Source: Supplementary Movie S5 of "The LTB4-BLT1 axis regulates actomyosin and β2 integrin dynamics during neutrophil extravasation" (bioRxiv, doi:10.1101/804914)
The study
The authors inject heat-killed E. coli particles into the hind footpad of mice, transfer purified neutrophils into the blood, and image them in vessels of the live, anaesthetised animal by two-photon intravital subcellular microscopy. They ask what the lipid signal LTB4 and its receptor BLT1 do in these cells.

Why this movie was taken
To follow non-muscle myosin IIA (NMIIA), an actin motor, in neutrophils that stop within a vessel. Neutrophils from GFP-NMIIA knock-in mice (white) were transferred into Alox5-/- mice, which cannot make LTB4. Vessels are labelled with anti-CD31 (blue). After a title card, the left panel shows vehicle (DMSO)-treated neutrophils, the right panel neutrophils pre-treated with MK886, which blocks LTB4 production. Single optical slices, about 1 h after inflammation, roughly 5-10 s apart, for 2-4 min. Each panel has its own clock (min:sec); the last readings are 2:33.6 (left) and 2:59.2 (right). Printed scale bars 5 µm (the legend says 3 µm).

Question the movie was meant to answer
Where in the neutrophil is NMIIA, does its distribution change over time, and does it differ between vehicle and MK886?

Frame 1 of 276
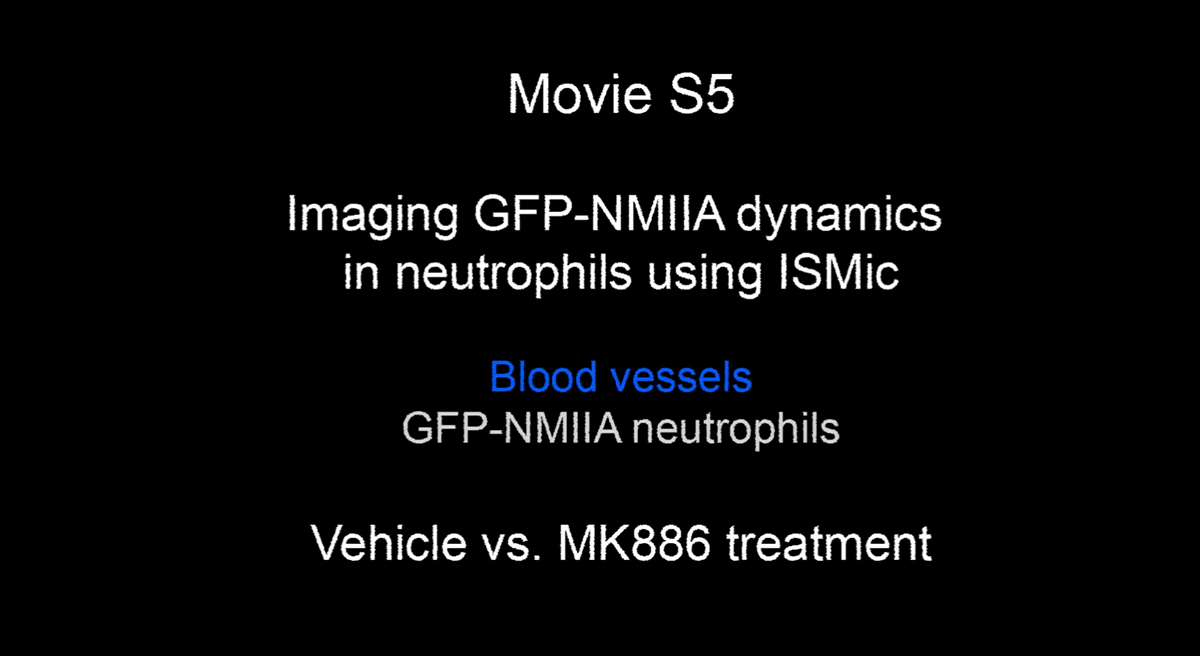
Neutrophils inside a blood vessel must stop against flow, flatten onto the endothelium and polarise before they can crawl or cross the wall, and this movie asks how their own LTB4 helps organise the motor that drives those shape changes. In the inflamed footpad, heat-killed E. coli would activate the tissue and endothelium; in other work, selectins then slow neutrophils and integrins arrest them. Actin polymerisation pushes out the front, while NMIIA filaments pull on cortical actin, usually at the rear and sides, to retract the tail and keep the cell polarised.

Neutrophils make LTB4 through 5-lipoxygenase, encoded by Alox5, with help from FLAP, the protein MK886 blocks. LTB4 acts through BLT1 on the same cell and its neighbours. Because the host lacks Alox5, the transferred neutrophils should be the main LTB4 source, so MK886 should remove most of the signal. GFP-NMIIA reports where the motor accumulates, not directly how hard it pulls; anti-CD31 marks the endothelium.

The state of the cells is not yet known: this frame is a title card naming the vessels, the GFP-NMIIA neutrophils and the vehicle versus MK886 comparison, so it gives no evidence yet on arrest, polarity or myosin position.

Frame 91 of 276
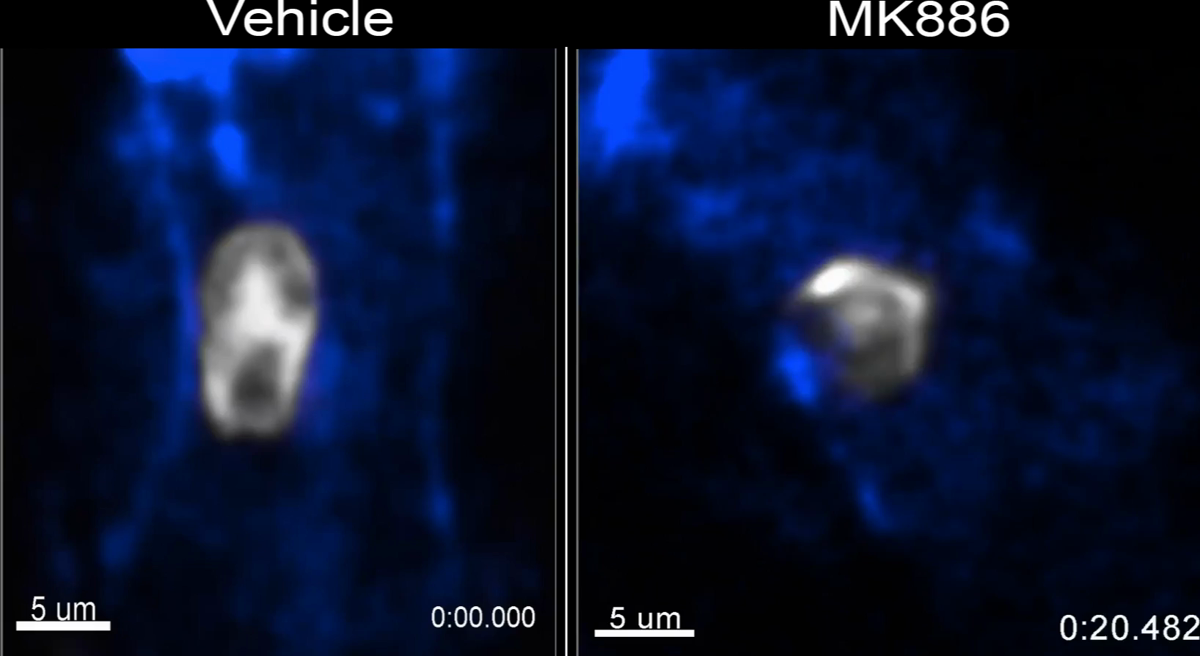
The vehicle neutrophil is already elongated in its first frame, stretched along the vessel beside the CD31-marked wall, about 11 by 6 µm by the printed bar. Its NMIIA is unevenly distributed: a strong pool fills mid-cell and continues down both flanks around a dark pocket near one end, while the opposite end is dimmer. The pocket is probably a nuclear lobe that excludes myosin. The dimmer end could be an actin-rich front, but only movement can show which end leads.

The MK886 neutrophil, on its own clock at 20 s, is more compact, roughly 7 µm across and angular. NMIIA forms a cortical band along one side, with its brightest patch at one shoulder. So without its own LTB4, this cell can still recruit myosin to the cortex asymmetrically, if the block is effective. Cell stage or the height of the optical slice could also explain the difference between these two cells, and neither yet shows myosin redistributing.

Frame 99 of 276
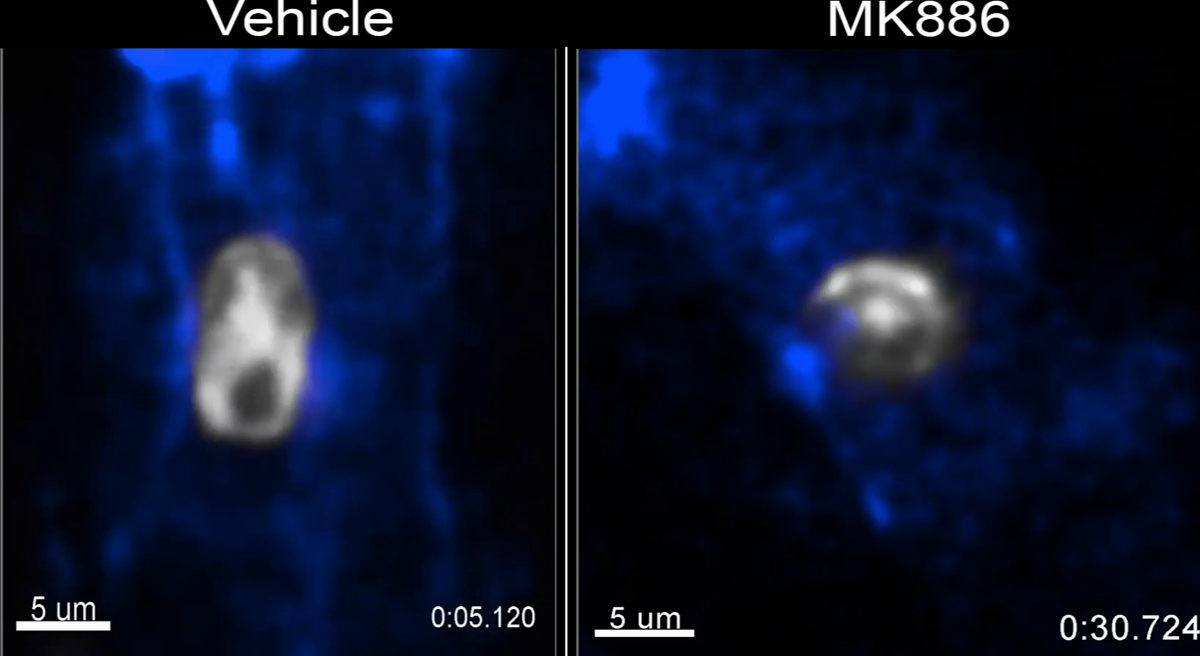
Over about 10 s, the MK886-treated neutrophil remodels its cortex and rounds up. The concentrated NMIIA patch at one shoulder fades as the band becomes a smoother, more even arc, still on the same side. The angular outline is lost, and the dim side away from the neighbouring CD31-bright spot reaches roughly 1 µm farther while that spot barely moves. Myosin filaments are probably assembling and disassembling along the cortex, so local pulling may be short-lived even though the overall bias persists. A bright inner pool also appears at the last time point; because the surrounding CD31 texture changes too, a shift in optical height could explain this pool and some of the rounding.

The vehicle neutrophil, only 5 s later, keeps its length, mid-cell pool and myosin-poor pocket, now more clearly rimmed by NMIIA. Its displacement is around half a micrometre, too little to tell front from rear. Its polarity is therefore stable so far, but these unequal intervals do not support a treatment comparison.

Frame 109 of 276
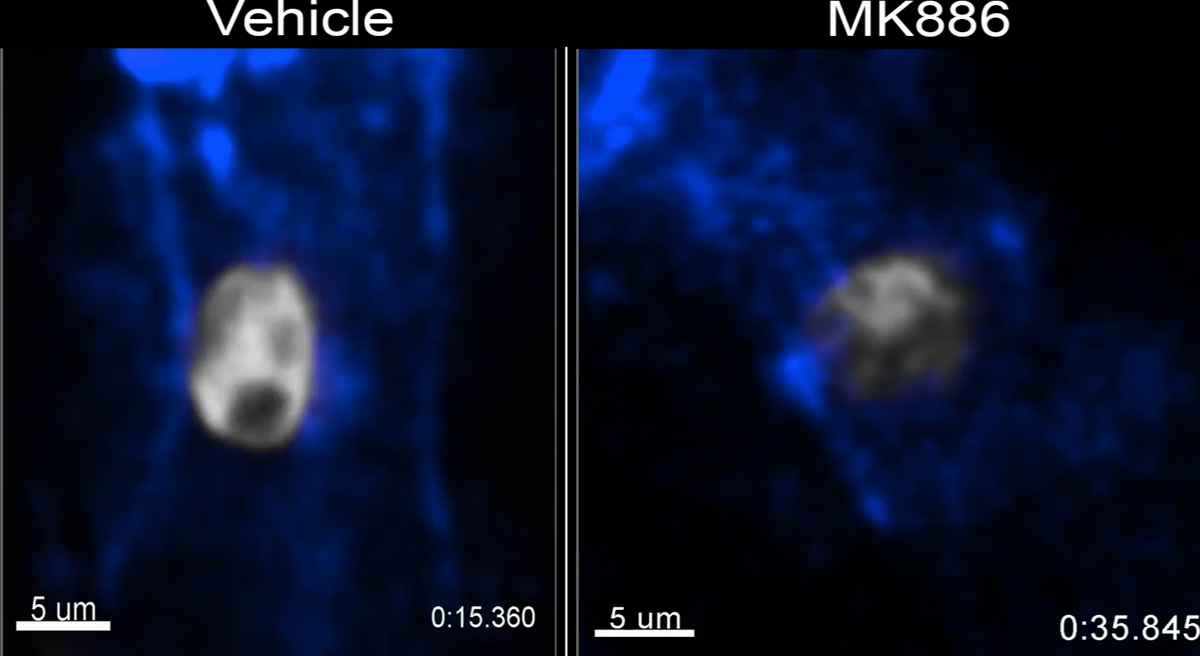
The vehicle neutrophil is shortening and broadening, as NMIIA spreads from mid-cell into the end that was dim. Over about 10 s its length falls from roughly 11 to 10 µm. Most of this comes from the dim end drawing in, by more than the nearby CD31-bright spot shifts. Myosin now reaches that end, mainly along one flank and around a small new dark pocket, while the larger pocket becomes wider and flatter. Local contraction of cortical actin could pull in this end and squeeze a nuclear lobe, though cell rotation could produce a similar view. My suggestion that the dim end was an advancing front is weakened, since it is withdrawing.

In the MK886 neutrophil, 5 s later, the bright arc and inner pool give way to a dimmer, patchy NMIIA network, still biased to the same side. Filament disassembly is possible, but the CD31 texture also changes, so an optical-height shift may explain much of the loss.

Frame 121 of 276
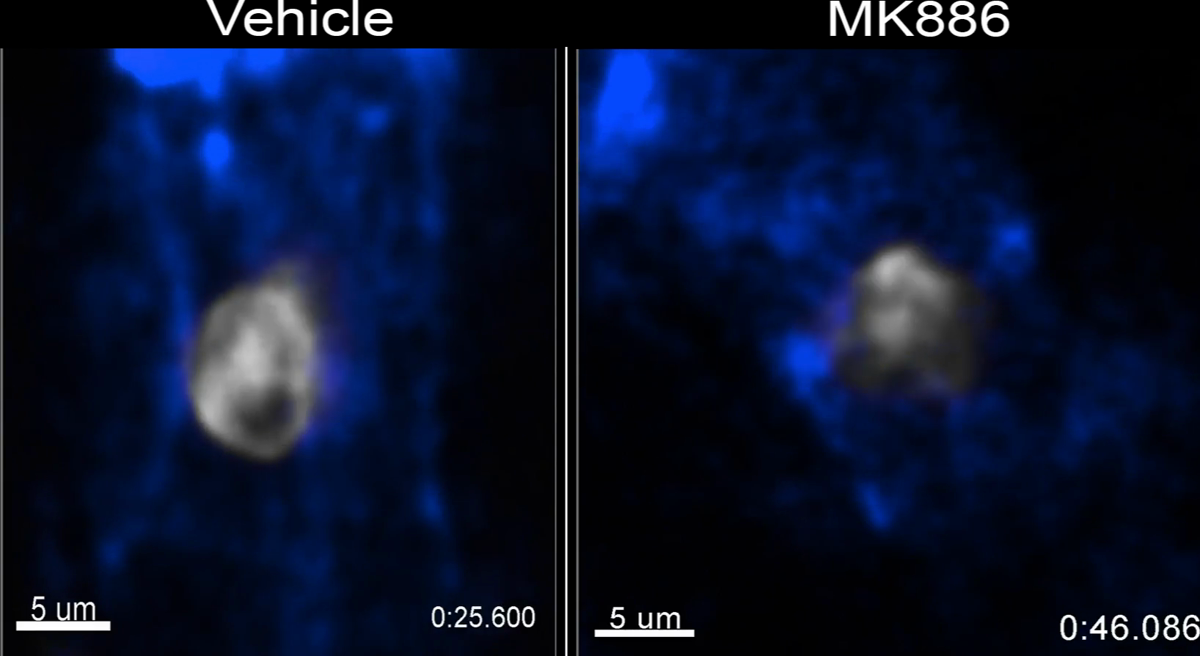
The vehicle neutrophil reshapes the end that was drawing in. Over about 10 s, one shoulder flattens inward while the other corner extends into a short, tapered, NMIIA-poor nub, so the cell becomes lopsided. The pocket end reaches about half a micrometre farther along the vessel. The nub could be a trailing tail or a new actin-driven protrusion. A mature neutrophil tail is usually myosin-rich, but a small protrusion would be expected to exclude the motor, so direction remains unresolved. The pocket also grows paler and less sharply rimmed while the CD31-marked walls blur, so a change in optical height may explain that loss of contrast.

In the MK886 neutrophil, NMIIA becomes concentrated again. Within 5 s the patchy network gives way to two foci in a wedge-shaped cell; 5 s later these form a cortical cap and inner patch in a more compact outline, with the opposite side still dim. The earlier fading was therefore not lasting loss. Rapid filament turnover is plausible, though CD31 texture changes again. Both cells remodel, with no clear treatment difference yet.

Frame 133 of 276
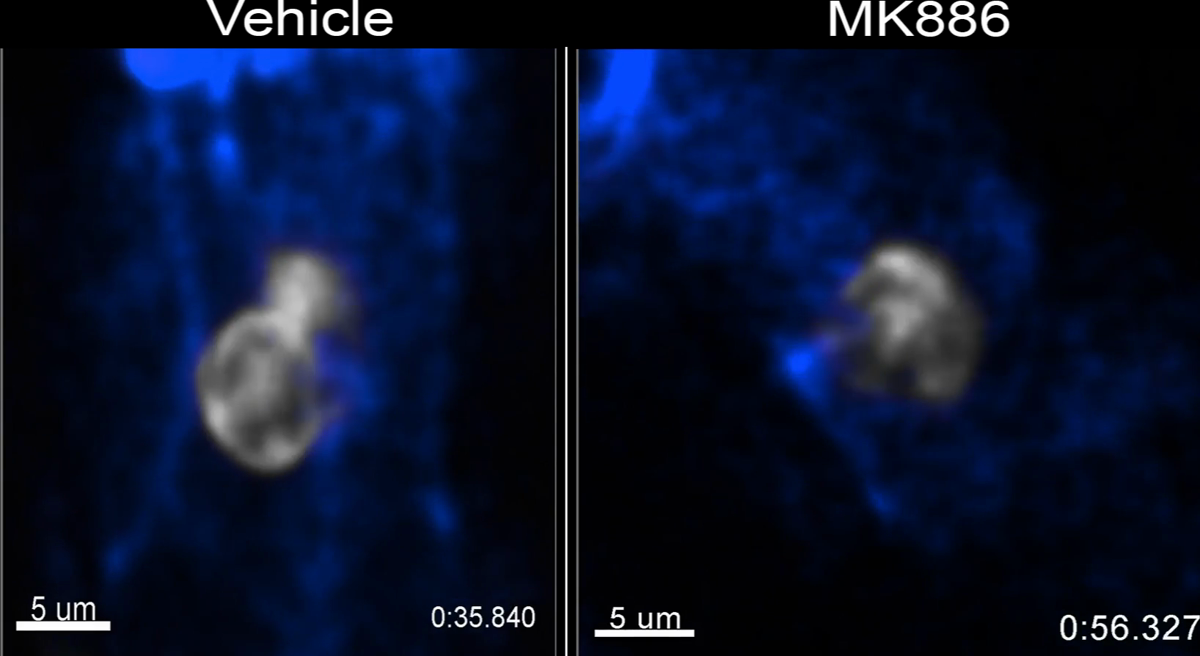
The vehicle neutrophil separates into two NMIIA-rich compartments. Over about 10 s, the myosin-poor nub first broadens and gains NMIIA, then becomes a bright, rounded lobe joined to the rounder body by a narrow neck. The whole cell lengthens from roughly 10.5 to 12 µm. The lobe's late filling with motor argues against a persistent myosin-free actin front. It could be a forming tail, or a bleb that pressure pushed out before its cortex rebuilt. Constriction at the neck is plausible, but NMIIA forms no distinct ring there. In the body, NMIIA outlines the rim and several small dark compartments where one large pocket had been, perhaps nuclear lobes rearranging or a different slice through them.

The MK886 neutrophil keeps its bias: its cortical cap thickens into a hooked crescent joined to the inner patch. The cell's flank becomes indented, with a faint strand reaching toward the CD31-bright spot, possibly an adhesion. This cell does not form a comparable lobe here, but one pair of cells cannot establish a treatment effect.

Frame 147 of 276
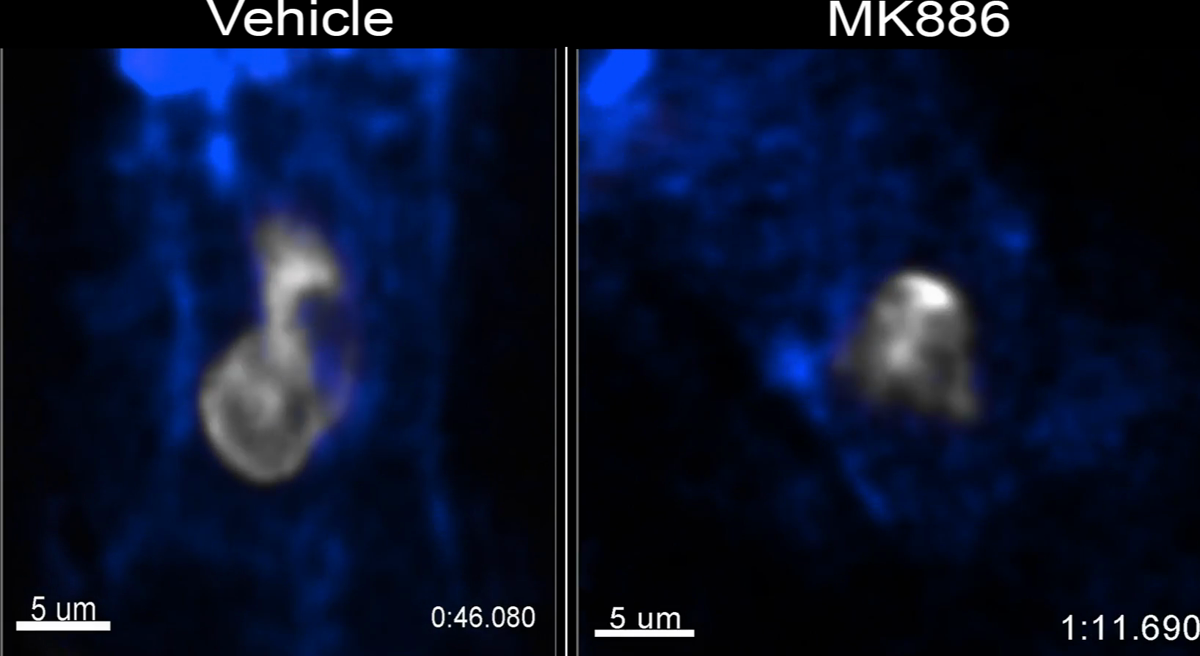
The vehicle neutrophil is stretching into a body and tail-like lobe, with NMIIA concentrating between them. Over 10 s it lengthens from about 12 to 14 µm: the lobe reaches roughly 1.5 µm farther along the vessel, while the body shifts only about half a micrometre the other way. NMIIA brightens at the lobe's base and along the connection as the tip dims, so the motor could be pulling the two parts together or bracing the link. A faint rim now bridges lobe and body around a myosin-poor space containing some CD31 signal. The "neck" may therefore be partly the filled side of a wider cell, or cytoplasm bending around endothelium.

Over 15 s, the MK886 neutrophil gathers its crescent into a compact polar cap. The capped edge draws in about 1.5 µm and the dimmer opposite side extends nearly 1 µm, while the neighbouring CD31-bright spot barely moves. This fits a contracting, myosin-rich rear, so blocking LTB4 synthesis has not abolished polarity here, though slice height still changes somewhat.

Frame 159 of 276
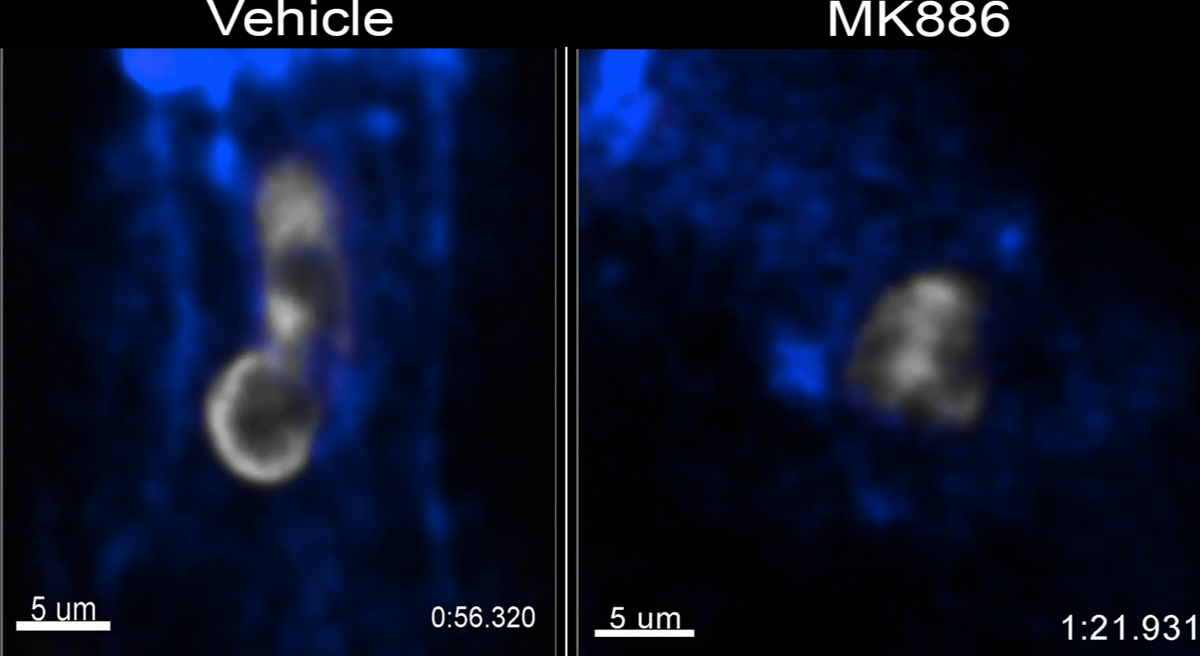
The vehicle neutrophil is now clearly elongating with opposite ends doing different things: the lobe reaches about 3 µm farther along the vessel in 10 s, faster in the second half, while the far edge of the body hardly moves. The cell is now about 17 µm long. As the lobe extends, NMIIA clears from the body's interior and brightens into a cortical crescent facing away from the lobe. That fits a myosin-rich rear, so I would now read the lobe as the probable front rather than a tail. Crescent contraction could push cytoplasm forward while actin extends the lobe, though the rear has not yet followed. A compact NMIIA focus remains beside the neck, next to a widening dark space that may hold a nuclear lobe. Some interior clearing could come from a different slice.

The MK886 neutrophil loses its sharp polar cap: NMIIA becomes dimmer and spreads into a patchy band through the cell, which stays compact without sustained advance. Changing CD31 texture means slice height may contribute, but its polarity appears less stable here.

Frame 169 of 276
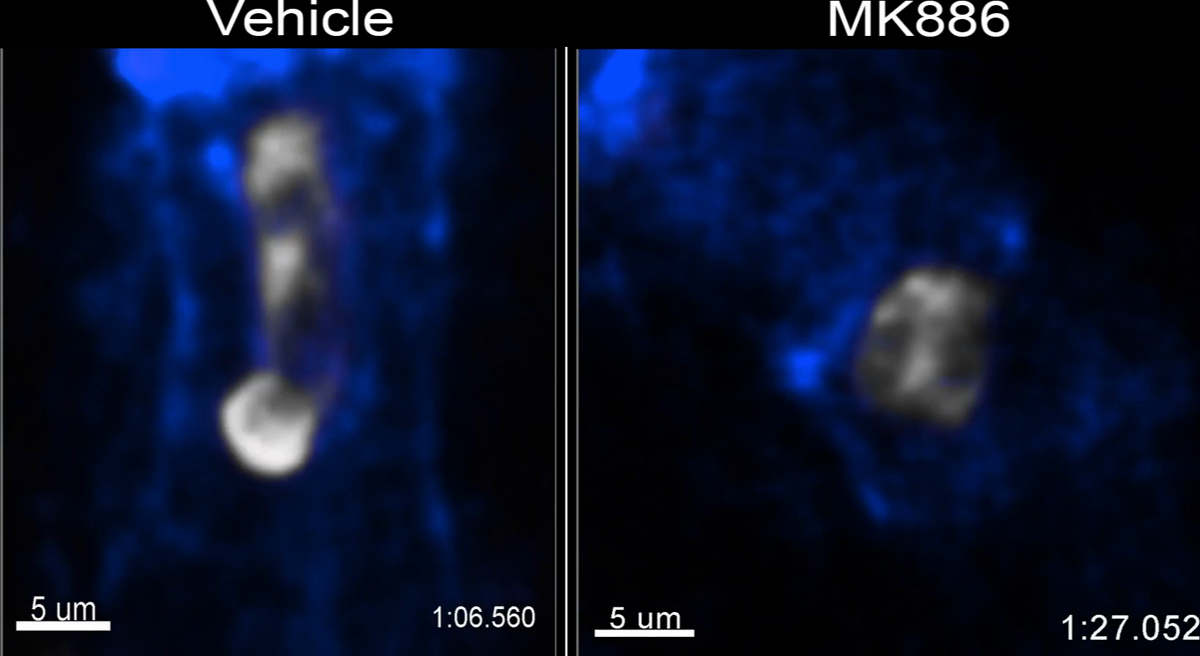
The vehicle neutrophil is now gathering NMIIA at its rear and shrinking that end while the lobe keeps advancing, which strengthens the front-rear reading. The lobe gains about 2.5 µm in 10 s at a fairly steady pace beside a nearly fixed CD31-bright spot, so the cell reaches roughly 19 µm. The rear crescent thickens first; in the last 5 s the rounded body shrinks from about 6 to 5 µm across and fills into a bright cap. Cortical contraction there probably squeezes cytoplasm and nucleus forward, although the far edge has followed by only about 0.4 µm and may still be adherent. The NMIIA focus I placed beside the neck travels with the lobe, so it is not a fixed constricting collar. The dark spaces around it may be nuclear lobes passing through. A slice shift could add to the cap's filling.

The MK886 neutrophil, only 5 s later, keeps its dim, patchy NMIIA and compact form without a rear cap. A newly visible CD31 line nearby suggests some change in slice.

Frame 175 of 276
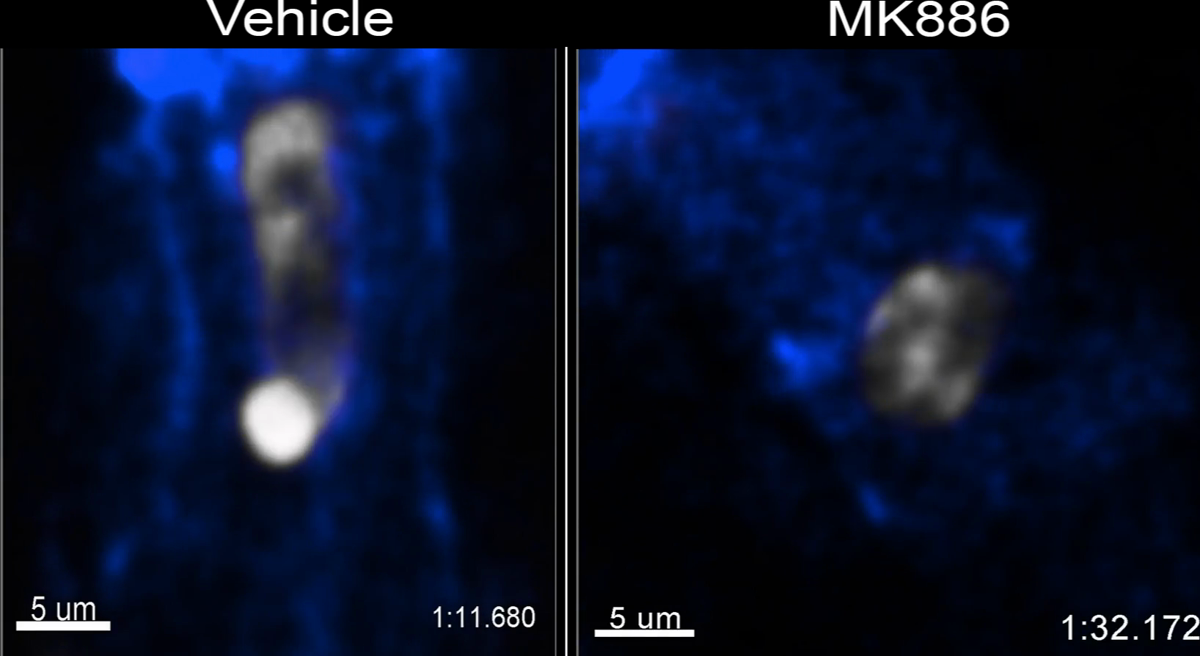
The vehicle neutrophil is now contracting its rear into a compact, NMIIA-packed knob, and that end has begun to follow the front. In 5 s the rear shrinks from about 5 to just over 4 µm across, and its myosin-poor interior fills in. Its far edge and one flank draw in by roughly 0.6 and 1 µm. Meanwhile the lobe advances only about 0.7 µm, slower than before, so the cell stays near 19.5 µm long. The lobe and middle also widen, as expected if rear contraction squeezes cytoplasm and perhaps nucleus forward while adhesions there start to yield. A slice grazing the cortical cap could exaggerate the filling, and the near-saturated signal cannot show how much myosin was added. The mid-cell NMIIA focus softens, while the front keeps some motor around a dark pocket, so NMIIA is rear-biased rather than confined there.

Also over 5 s, the MK886 neutrophil stays compact with patchy NMIIA foci and builds no comparable rear.

